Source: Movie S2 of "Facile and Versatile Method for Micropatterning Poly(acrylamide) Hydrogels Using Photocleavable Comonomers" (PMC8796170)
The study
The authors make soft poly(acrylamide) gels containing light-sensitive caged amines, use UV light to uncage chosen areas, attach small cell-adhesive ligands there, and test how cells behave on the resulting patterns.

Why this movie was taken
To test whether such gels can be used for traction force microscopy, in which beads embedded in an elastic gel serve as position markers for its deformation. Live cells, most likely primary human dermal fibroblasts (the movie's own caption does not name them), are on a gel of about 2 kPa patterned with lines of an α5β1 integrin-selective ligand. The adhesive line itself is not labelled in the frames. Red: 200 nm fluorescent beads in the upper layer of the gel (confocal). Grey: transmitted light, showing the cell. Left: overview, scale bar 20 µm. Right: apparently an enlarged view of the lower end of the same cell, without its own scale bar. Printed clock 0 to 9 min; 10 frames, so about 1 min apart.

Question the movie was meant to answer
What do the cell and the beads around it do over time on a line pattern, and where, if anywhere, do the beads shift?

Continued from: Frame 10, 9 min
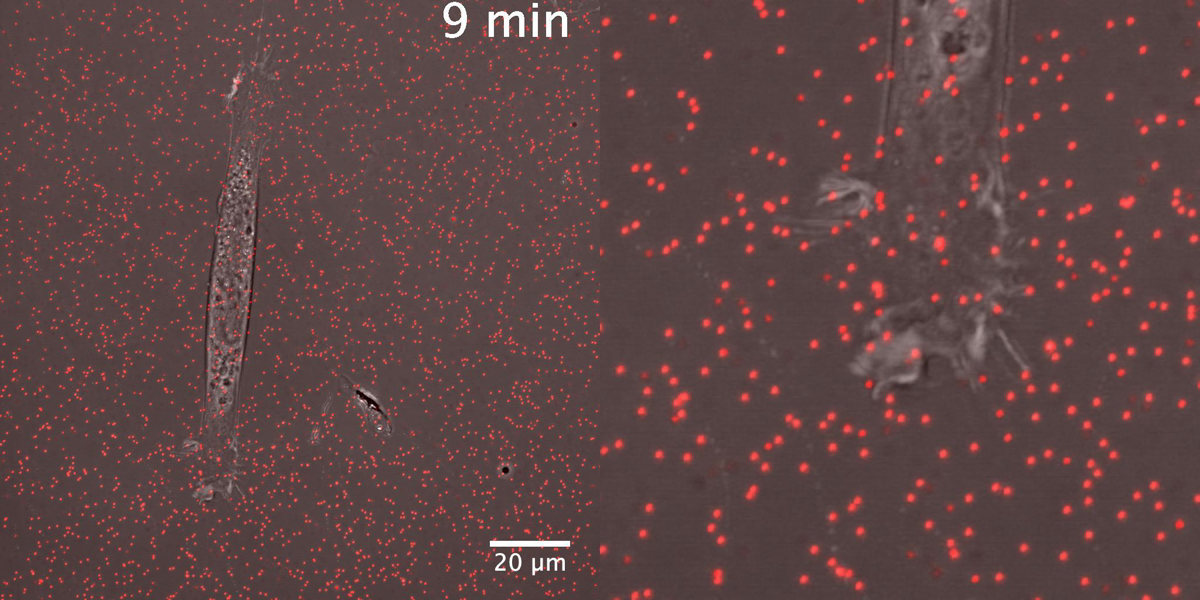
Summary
The cell, probably a dermal fibroblast, stays stretched as a spindle, as expected if α5β1 adhesion is confined to a line. Actomyosin presumably pulls inward through integrin adhesions near both tips, straining the soft gel, while actin assembly continually rebuilds the membrane above. At the lower tip, beads on one flank moved toward the body throughout, while those on the other briefly moved outward at 2 min, suggesting release or redistributed load, then inward again at 3 min. From 4 to 9 min pull kept building mainly on the first flank, with the centre contributing variably. Summed over the movie, the most displaced beads moved roughly 1.5 to 2.2 µm toward the body at the lower tip and about 1.4 to 1.8 µm at the upper tip.

Just behind each tip, beads moved the opposite way, mostly by 0.4 to 1.4 µm, so the gel was squeezed there. Under the middle of the cell it barely moved.

Ruffles changed far faster: a scalloped margin at 2 min, a thick central fold at 5, a ribbed fan at 7, and a side fan with straight fibres at 9. Most vanished without gel recoil. The body barely moved, so the cell tensed its substrate without clearly migrating.

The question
The movie largely answers it. The cell stays elongated and mostly in place, ruffling at both ends, while beads under and just beyond both tips shift toward the body and beads behind them shift outward. At the lower tip the shift is largest on one flank; it fades with distance and far beads stay put, which argues against stage drift. Comparing 0, 5 and 9 min shows the accumulation; 2 min shows the brief opposing motion. The gel therefore reports local deformation, as traction force microscopy requires.

The movie does not show the line, total force or α5β1 dependence: there is no ligand label, relaxed-gel reference or blocking control. The upper end is not enlarged, so its shifts are measured less precisely, and exact force balance between the ends is untested.

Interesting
1. Ruffling and traction are largely uncoupled. Fans at 7 and 9 min extend sideways over nearly still beads, possibly because they reach beyond the ligand line and cannot adhere. I am fairly confident of the low load, less so of the cause. Imaging labelled ligand, paxillin and actin together would test it.

2. The boundary between inward and outward bead motion moves away from the body, by roughly 7 µm on the lower tip's pulling flank and 3 to 4 µm at the upper end. Beads first dragged inward later turn back. Load is probably passing from older adhesions to newer ones farther out while the older ones let go; a local contraction of the thin region could add to it. The motion is clear, its cause a guess. Paxillin imaging, myosin inhibition and final cell removal with trypsin, giving a relaxed reference, would help separate these.

3. Ring-like and dark-centred round bodies come and go behind the ruffling tip throughout. They could be macropinosomes, which colliding ruffles can form in other cells (PMC8355319), linking ruffling to fluid uptake, but confidence is low because focus also changes their look. Fluorescent dextran uptake, with and without a macropinocytosis inhibitor, would test this.

